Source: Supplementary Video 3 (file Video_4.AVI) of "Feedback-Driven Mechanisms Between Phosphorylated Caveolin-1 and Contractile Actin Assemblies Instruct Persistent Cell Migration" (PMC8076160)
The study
The authors work with human osteosarcoma (U2OS) cells in culture and ask how caveolin-1 (CAV-1), the main structural protein of caveolae, and the actin cytoskeleton influence each other, and what this means for cell shape and migration. They made CAV-1 knockout cells by CRISPR/Cas9.

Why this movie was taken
It is part of the comparison of the cell edge with and without CAV-1, used to analyse membrane ruffling and protrusion. Live phase contrast imaging, with no fluorescent marker; grey levels are optical contrast, not a reporter. Left panel: wild-type (WT) cell; right panel: CAV-1 knockout (CAV-1 KO) cell. One frame every 2 s for 10 min; the printed clock (min:s) runs from 00:00 to 10:00. Scale bar 10 µm.

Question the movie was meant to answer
Does loss of CAV-1 change the movement of the cell edge, and if so, where along the edge, how often and how far does it move?

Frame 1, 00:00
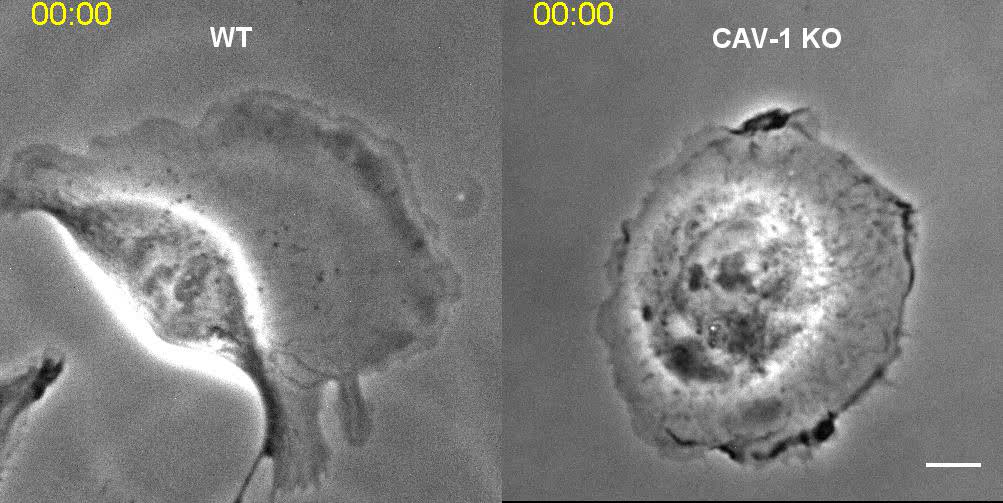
Cell migration depends on dividing the edge into regions with different jobs. At a protruding front, Arp2/3-branched actin polymerises against the membrane and pushes out a thin lamellipodium; where that sheet fails to stay attached, it lifts and folds back as a ruffle. Elsewhere, RhoA-driven actomyosin contracts and holds the sides and rear in. CAV-1 could influence this balance because, in other work, it affects Rho-family GTPase signalling, and caveolae link to actin stress fibres and buffer membrane tension. The movie asks whether the edge moves differently without it.

The WT cell is already polarised. It spreads a broad, flat lamella on one side, bordered by a thin scalloped rim with a denser band just behind, probably thicker, actin-rich cytoplasm or folded membrane. The thick nuclear region sits against the opposite, smooth concave edge, which is probably under contractile tension and runs between two drawn-out, presumably anchored ends.

The CAV-1 KO cell has no clear front or rear: it spreads almost radially around a central body. Dense, phase-dark ridges sit at separate stretches of its margin, consistent with upfolded ruffles, while thin sheet borders other stretches. One frame cannot show how often or how far either edge moves, and these are single cells.

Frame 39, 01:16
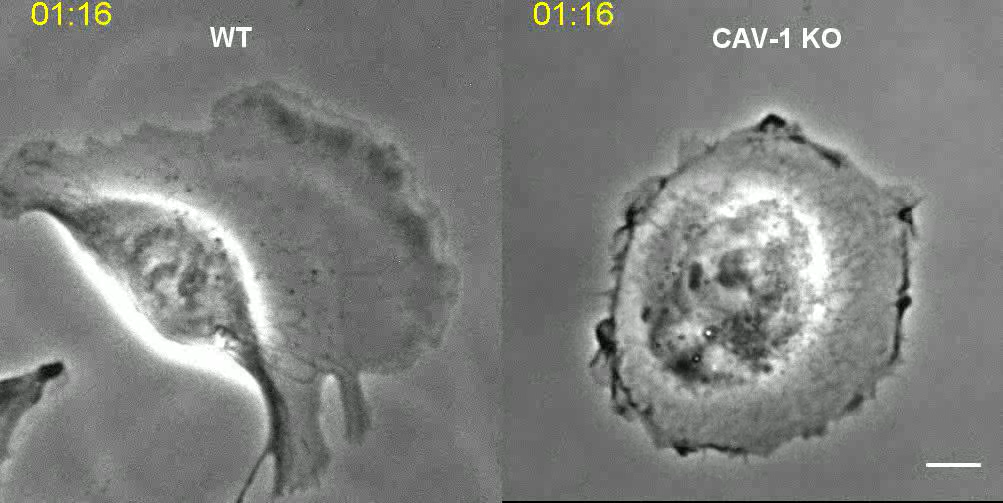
The CAV-1 KO cell repeatedly extends and folds its edge around much of its perimeter, without visibly moving as a whole. Its left margin begins as a thin sheet; from about 00:26 to 01:04, dark folds spread along it as the boundary pulls in by roughly 4-5 µm, leaving fine spikes, perhaps retraction fibres or filopodia. On the opposite side, the initial ridge breaks up, thin sheet extends about 5 µm beyond it by 00:42, then new dark folds form. Different sectors are therefore out of phase. Probably, actin pushes out weakly attached lamellipodia that actomyosin and membrane tension draw back.

The WT cell confines its remodelling to the lamella. The dense band breaks into patches and re-forms closer to the rim, while the right rim advances by roughly 1-1.5 µm and the upper lobe by about 1 µm. The lower part of the concave rear, where it runs into the tail, draws in by about half a micrometre, so front and rear already shift slowly in the same direction. This suggests steadier, spatially restricted protrusion, but one cell of each type cannot establish that CAV-1 loss causes the difference.

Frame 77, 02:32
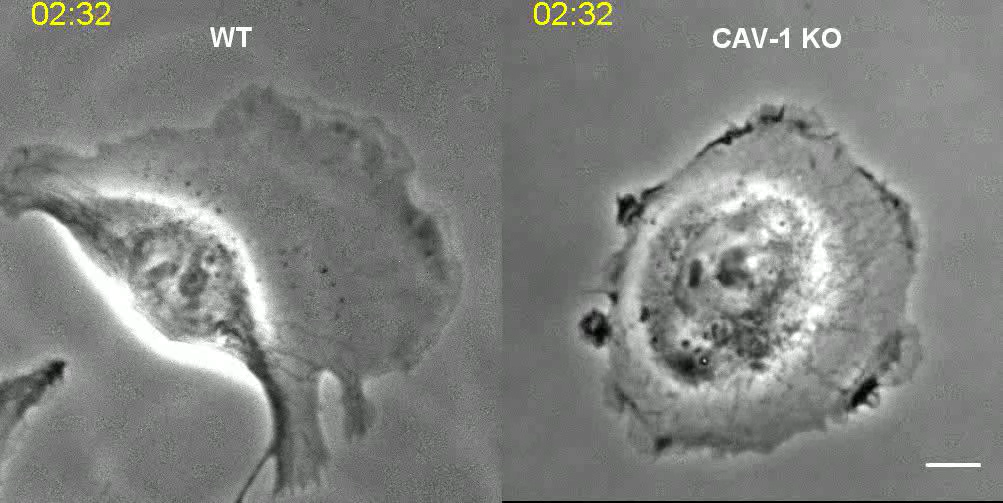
The CAV-1 KO cell keeps cycling its edge between protrusion and folding, and at the top the protrusion travels sideways. Thin sheet lies left of the apex at 01:20, pushes out 4-5 µm near it around 01:58 and reaches its right side by 02:24, so that the site of extension moves along the margin at roughly 15 µm per minute with ridges forming behind it. Probably actin assembly is switched on in neighbouring membrane as it declines behind, as in the protrusions seen travelling along the perimeter of other cells (PMC3914813). The lower right edge carries ridges first, then sends out a sheet of about 5 µm by 02:30, with a dense fold behind it.

Along the left margin, the long folds gather into two compact clumps that persist to 02:32. They are not stalled: small folds keep arising at their outer side, every 10-20 s, and sweep inward by a few micrometres. Repeated local ruffling therefore maintains them, most clearly in the upper clump.

The WT cell's dense band fades and fragments, persisting most clearly on the right, while the right rim gains about 1 µm and the lower rear draws in by about half that.

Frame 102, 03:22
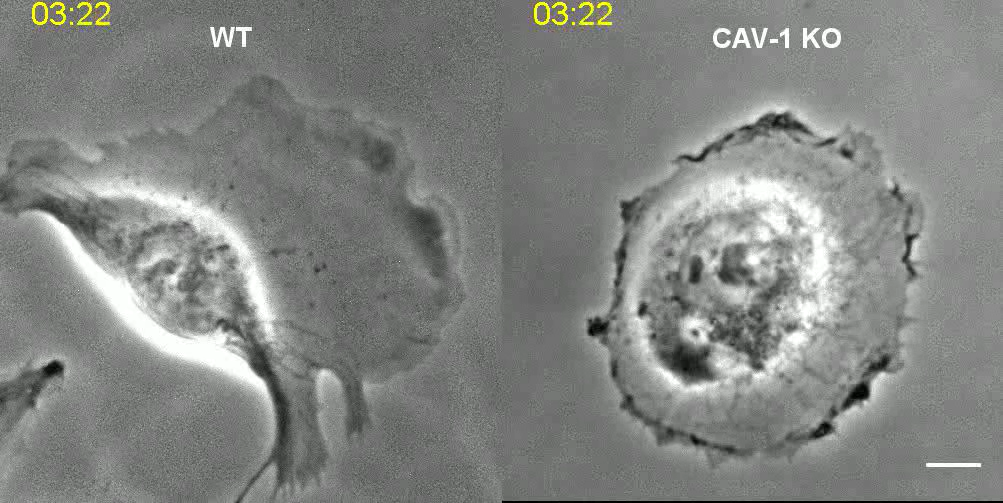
The CAV-1 KO cell now brings almost its whole margin into the fold-and-extend cycle, with sheets travelling along the edge. At the lower right, the sheet pulls in by about 4 µm and becomes a dense fold within about 16 s; further folds sweep inward there before the ridge narrows after 03:00. As it folds, protrusion moves on along the lower margin, reaching about 6 µm at its right part by 03:10 before folding. A second sheet starts at the lower left around 02:38 and moves the opposite way, so the two approach each other along the bottom. The sheet that crossed the top reaches the upper right by 03:20, about 5 µm out, and the right edge folds by 03:14. Sideways spread of actin assembly would explain this sequence, though the driver is not visible.

On the left, both clumps shrink and a thin, ridged margin re-forms between them, so that ruffling is reversible.

The WT cell instead gathers its dense band into two broad patches that stay behind the rim. Its upper lobe advances by roughly 1-2 µm, its right rim by about 1 µm, and a small sheet extends near the left tip, while the lower rear draws in by about half a micrometre. Its protrusion appears slower and better retained, perhaps through firmer adhesion, though adhesions are not visible here.

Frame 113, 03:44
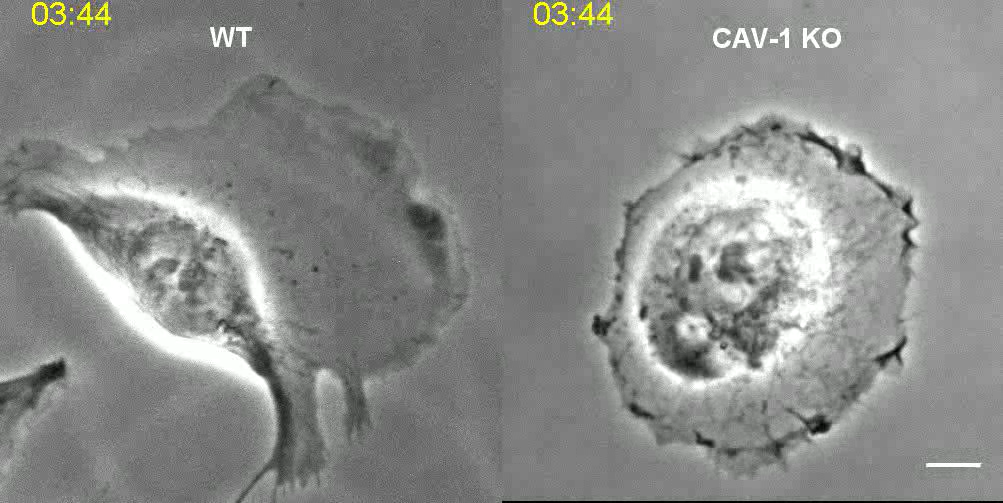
The CAV-1 KO cell turns protrusion into folding along its upper right margin. The sheet that had extended there draws in by roughly 4 µm, and by 03:36-03:40 a nearly continuous dark ridge lines the sector. It breaks into denser knots by 03:44, while the neighbouring fold at the top thins and leaves light sheet. The ridge probably forms as lamellipodium lifts and is swept back, then crumples unevenly where some points hold to the substrate.

Along the bottom, the two sheets that had been approaching each other meet and merge into one protrusion, which stands 3-5 µm out by about 03:42 beyond a fragmenting fold. Local clearing of a fold can thus go with extension. At the lower right, a small sheet outside the fold at 03:26 is withdrawn by 03:36, leaving a compact, pointed fold. The left clump persists, making it the slowest site to clear.

The WT cell condenses its right patch, with at most about 1 µm of advance in the rim beside it, while the upper lobe keeps its position and the rear moves too little to see in 22 s. Material is thus rearranged behind a largely retained edge.

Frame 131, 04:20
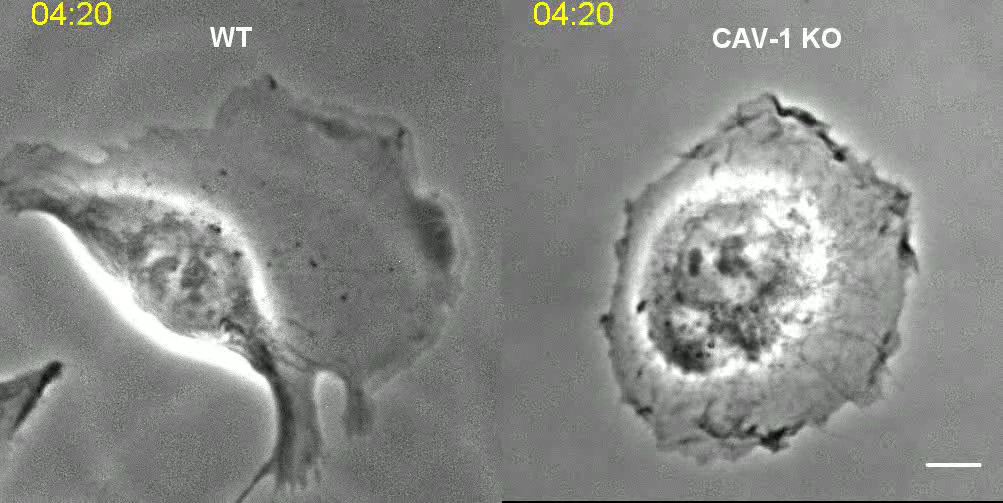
The CAV-1 KO cell restarts protrusion at the top, next to its recently folded upper right margin. Two rounded, flat lobes push out after 03:56, and the edge gains roughly 4 µm in all. By 04:14 a dark ridge starts on the new outer boundary, spreading along it by 04:20 while the old fold at its base fades. The membrane here seems to lift at its tip before the sheet has visibly retracted, so folding need not accompany inward sweep. The rounded outline allows a bleb-like, pressure-driven start, but flatness and later folding favour an actin-driven lamellipodium.

Along the bottom, the merged sheet collapses by 03:56-04:02 into one nearly continuous fold, so adjoining sectors can fold together after their protrusions meet. New sheet then extends toward the lower left after 04:08. The upper right ridge first becomes continuous, then breaks up as thin sheet grows into a corner. At the lower right, the compact fold thins and sheet extends near it, and the slow left clump finally shrinks.

The WT cell keeps its right patch but disperses the upper one, and a narrow band forms nearer the upper rim. Its upper right rim gains up to about 1 µm, and the rear barely moves in this time.

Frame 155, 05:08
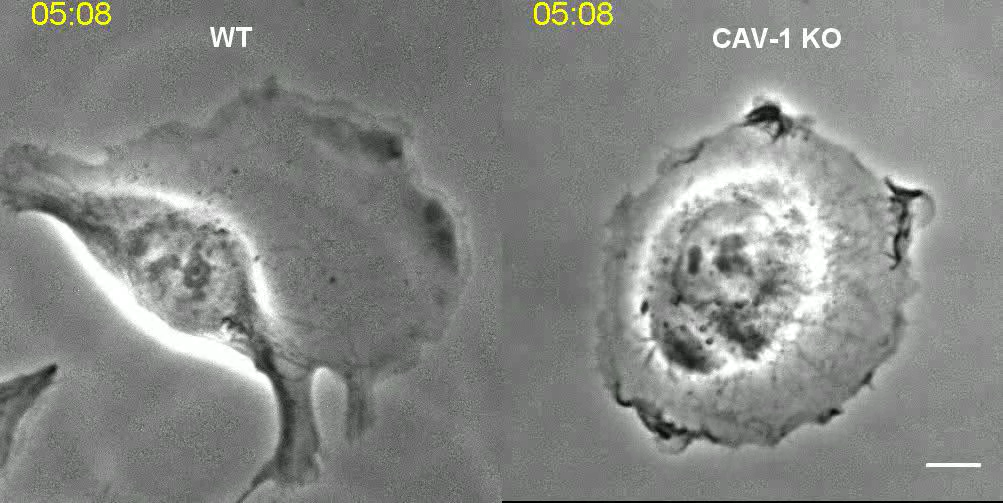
The CAV-1 KO cell gathers its ruffling into a few compact sites and leaves much of the margin between them as thin sheet. At the top, the long ridge first spreads over the apex by 04:28, then shortens into a dense clump by 04:36, with little thin sheet outside it. The folded membrane probably crumples sideways as its supporting actin is drawn together or disassembled, so ruffles can shrink along the edge as well as sweep inward.

The right corner completes another cycle: a rounded sheet of roughly 5 µm extends by 04:38, collapses into a hooked fold by 04:52, and a new lobe of similar reach stands outside it by 05:08. Renewed protrusion therefore need not wait for the old fold to clear. Bottom folds join into a long ridge, then concentrate at the lower left, while the left clump clears.

The WT cell rebuilds its upper patch, densest toward the right, and keeps its right patch. Its right rim creeps forward by just under 1 µm and its lower rear draws in by about half that, a slow shift beside the larger rearrangement of the patches.

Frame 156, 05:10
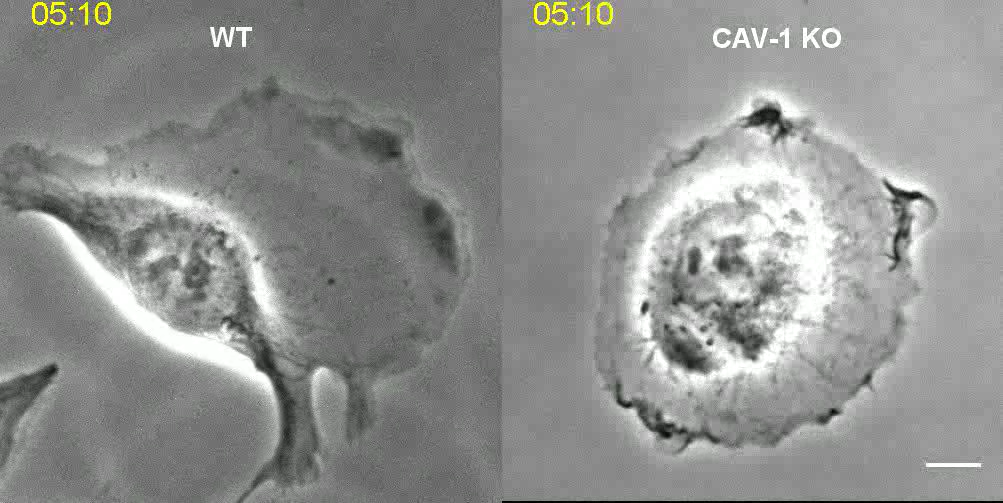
The CAV-1 KO cell hardly changes in these 2 s, as expected if its folds take many seconds to form and clear. The one candidate for change is the new lobe at the right corner. Its curved rim looks darker and more continuous with the hooked fold, as though the fold were starting to run out along the lobe's edge. If real, this would be the lobe's margin thickening or lifting while still extended, as the top lobes did earlier, before any visible retraction. Outward movement is at most a few tenths of a micrometre, too little to count as protrusion, and the picture's sharpness also shifts between these frames, so the darkening needs later frames to confirm it.

The top clump and the lower left folds hold their shape. The WT cell likewise keeps both dense patches, its rim and its concave rear in place.

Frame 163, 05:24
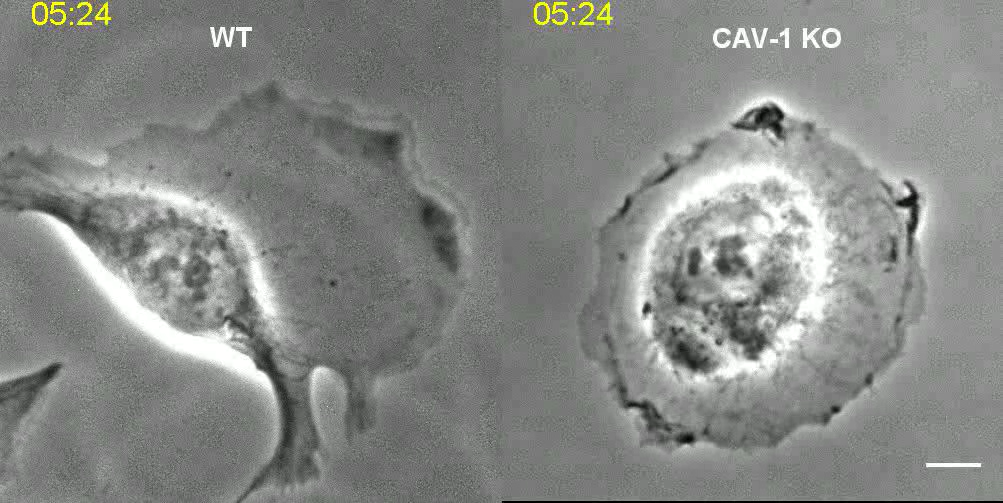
The CAV-1 KO cell folds one sector while it respreads another, so its margin is still not protruding in step. At the right corner, the lobe stays out as a thin sheet until about 05:16, then draws in by roughly 3-4 µm and crumples into a compact dark fold by 05:22-05:24. The rim darkening suspected at 05:10 did not develop into a steady ridge along the extended lobe; dense folding came with collapse. This lobe was probably poorly anchored. Just below it, a sheet spreads about 4 µm out beyond a dark line.

On the opposite, left side, long the slowest to recover, thin sheet advances roughly 4 µm over a broad stretch, mostly by 05:20, with folds left behind its new edge. Renewed actin assembly is the likely driver, and the site evidently kept its capacity to protrude. The top clump opens into an arched fold without clearing.

The WT cell keeps both its upper and right patches, with rim and rear almost unchanged in these 14 s.

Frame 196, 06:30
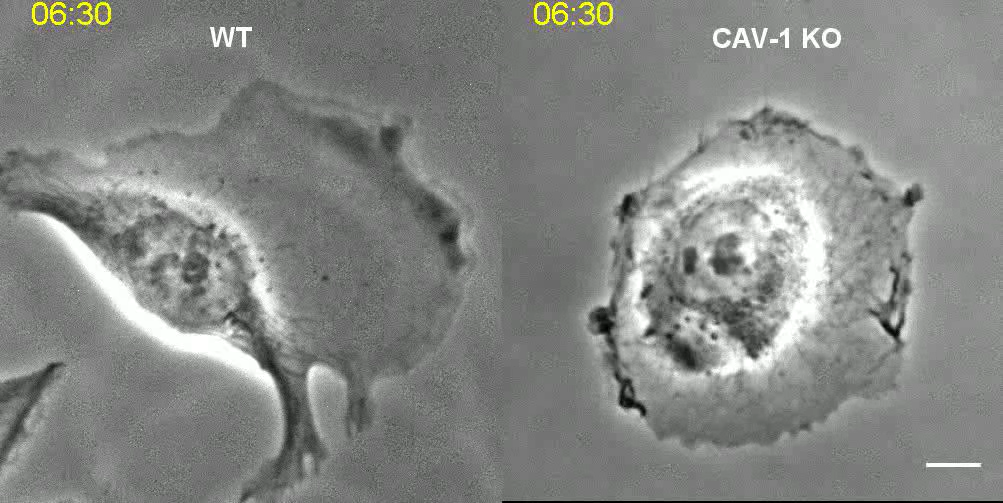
The CAV-1 KO cell loses the ground it had just gained on its left side. The sheet there collapses by 05:46 into nearly continuous dark folds, and from about 06:08 these gather into separate clumps as the margin between them draws in toward the nuclear region, by roughly 4-5 µm in places since 05:24. The clumps sit where the earlier left clumps did, so they may mark points where folded membrane stays anchored while actomyosin or membrane tension pulls in the edge between them, though neither force nor adhesion is visible.

Elsewhere the cycles continue out of phase. The top clump disperses by 05:46 as thin sheet extends, a new ridge lines it by 06:08, and that breaks up. The right corner's renewed lobe shrinks to a knot, while the fold below it lengthens, then hooks inward with thin sheet outside. The bottom clears its folds and keeps its sheet, so clearing need not accompany retraction.

The WT cell enlarges its upper patch, nearly joining the right one by 06:20 before it thins slightly. Its upper lobe first draws back, then pushes out again, while the right rim gains about 1 µm. The lower rear draws in by about half a micrometre, and a narrow gap opens in the tail by about 05:58, as though part of its sheet had let go of the substrate.

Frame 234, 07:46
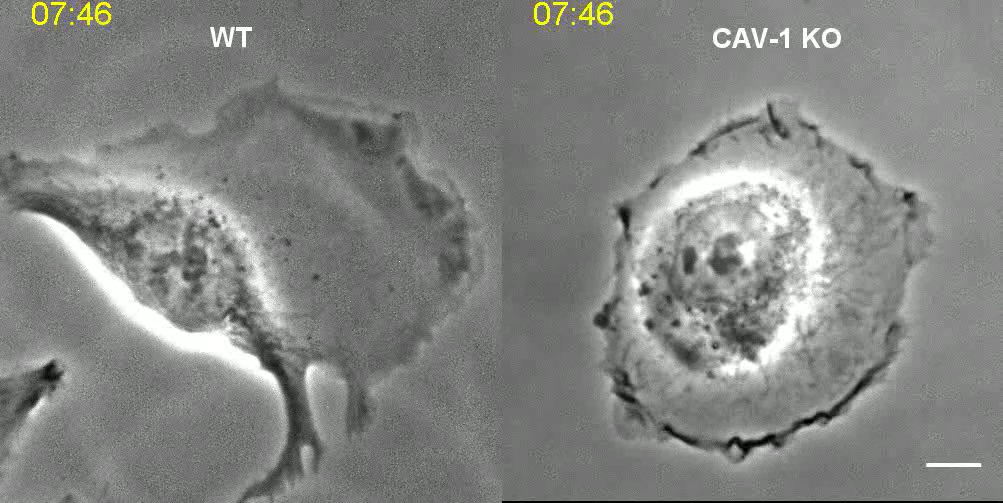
The CAV-1 KO cell folds the whole lower margin that had been calm sheet at 06:30. Ruffles build first on its two flanks by 06:56, while the sheet between them pushes out by 5-6 µm at its furthest around 07:20. By 07:34 that sheet has drawn in by a few micrometres, leaving fine spikes and one nearly continuous dark ridge, which thickens by 07:46. As around 04:00, neighbouring sectors here fold almost together rather than out of phase. Lifting may spread sideways through shared membrane tension or actin contraction, though separate ruffles could simply have merged.

New thin sheet already emerges at the lower left outside the ridge, and another lobe of roughly 4 µm at the right corner, where the hooked fold has cleared. The left clumps shrink, the upper one re-forming late, and the top extends sheet, then gains a ridge.

The WT cell spreads its right patch along the rim, which advances by perhaps 1-2 µm without collapsing; its upper patch becomes more diffuse. At the back it gives up ground: thin sheet along the arm at its left end withdraws by 2-3 µm by about 07:00, the tail gap lengthens, and the lower rear draws in by about half a micrometre. Rear withdrawal thus accompanies frontal advance.

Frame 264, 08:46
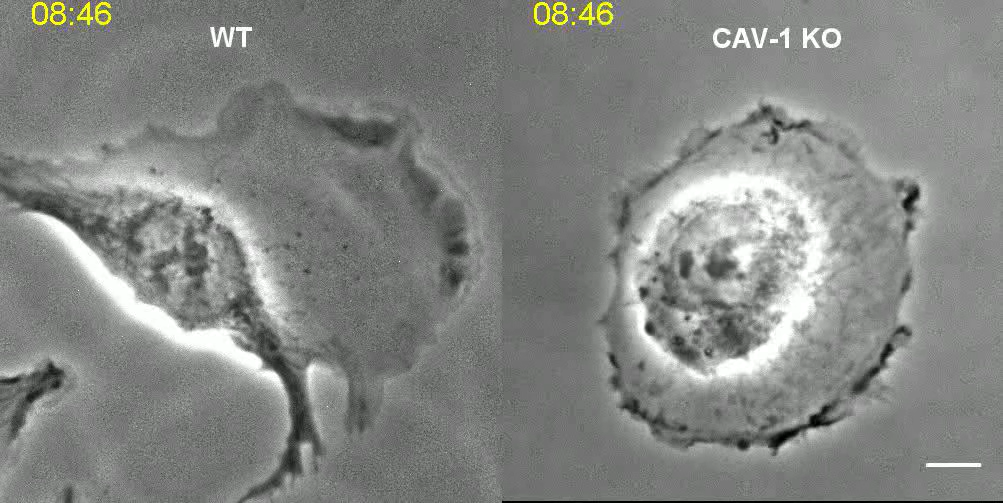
The CAV-1 KO cell takes apart the ridge that had folded its whole lower margin, and sector-by-sector timing returns. The ridge stays nearly continuous to 07:56, then thins toward the lower right while thin sheet appears outside it, including a pointed lobe of about 6 µm at 08:06-08:16. That lobe draws in from 08:16 and is gone by 08:46, and the ridge breaks into separate jagged knots with fine spikes. The near-synchronous folding was therefore transient; perhaps uneven anchorage and local actin turnover break the fold apart.

At the lower left, the new sheet collapses into folds by about 08:06. The right corner lobe darkens along its edge by 08:16-08:26, then crumples into a compact clump by 08:46. The left clumps disperse instead, leaving a thin, finely spiked margin, while sheet extends on both shoulders of the top, shifting on the left shoulder away from the apex.

The WT cell condenses its upper patch and divides its right one into short bars, perhaps small ruffles. Its upper lobe rounds out by roughly 1-2 µm, mostly after 08:36, and the lower rear draws in by about another 0.6-0.8 µm.

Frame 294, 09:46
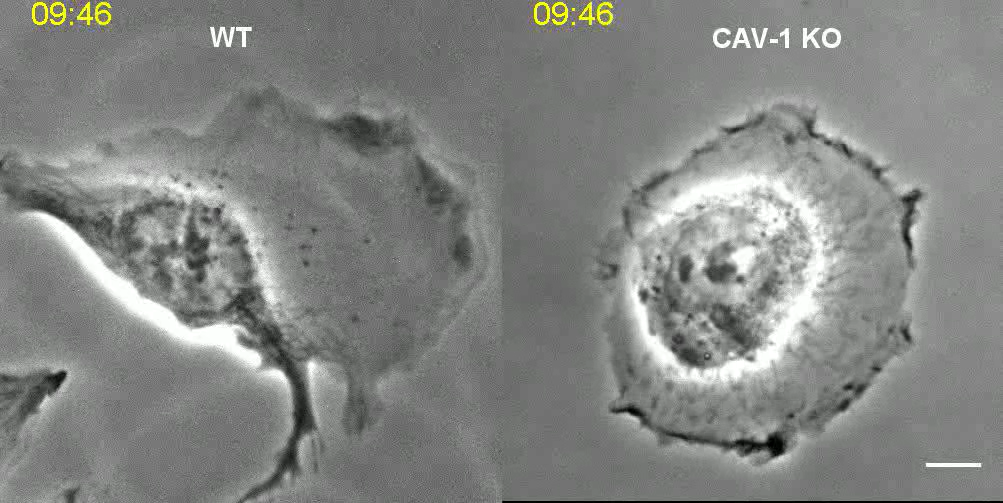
The CAV-1 KO cell refolds the lower margin it had just broken up, so whole-sector folding recurs there. The lower right knots first rejoin into a dense ridge by 08:56-09:06, which thins again by 09:36. Meanwhile thin sheet extends along the bottom around 09:16, then folds into a long ridge by 09:36-09:46 ending in a persistent dense clump. This looks more like folding passing between neighbouring sectors than synchronous collapse, although separate ruffles could also merge.

On the upper right, sheet draws into a nearly continuous ridge reaching the right corner, whose clump lengthens along the edge. On the left, a rounded lobe of roughly 4 µm appears by 09:36 and crumples into small knots by 09:46. It may be the protrusion from the left shoulder of the top, arriving after moving down the margin, although that sheet is faint in between. Its shape allows a bleb, but the crumpling better fits a weakly anchored lamellipodium.

The WT cell softens both patches while its right rim advances by perhaps 1-2 µm. Its upper lobe narrows to a point, giving up some of its recent rounding, so its gains are not always kept. The lower rear draws in by about 1 µm, and the tail thins to a narrow fork.

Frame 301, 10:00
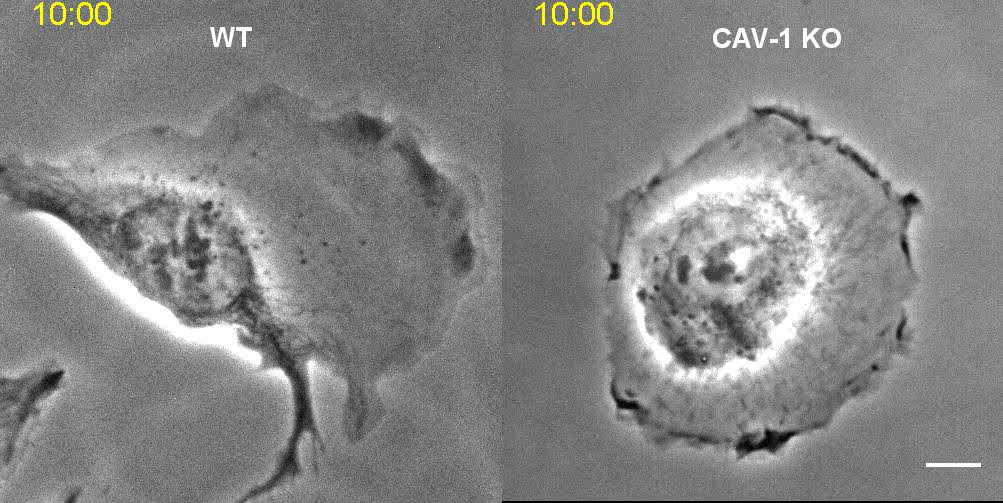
The CAV-1 KO cell ends the movie still cycling its edge, now drawing folded membrane into compact sites. The left lobe finishes collapsing: it pulls in by roughly 2-3 µm and its small knots merge into one dense knot by about 09:56. Along the bottom, the long ridge thins in the middle while a hooked fold at the lower left and the persistent bottom clump thicken, and the lower right ridge fades. At the top, a new ridge lines the apex next to the upper right fold. Probably, weakly anchored lamellipodia crumple where they remain attached, as actin between those points contracts or disassembles.

The WT cell tightens both dense patches with almost no change in its rim or rear in these 14 s.

Over 10 min, the KO cell made repeated excursions of about 4-5 µm around most of its margin, yet its outline shifted by only about 1 µm. The WT cell advanced its right rim by roughly 7 µm while its lower rear followed by about 5 µm. That fits a role for CAV-1 in restricting and stabilising protrusion, but one cell of each type cannot prove it.

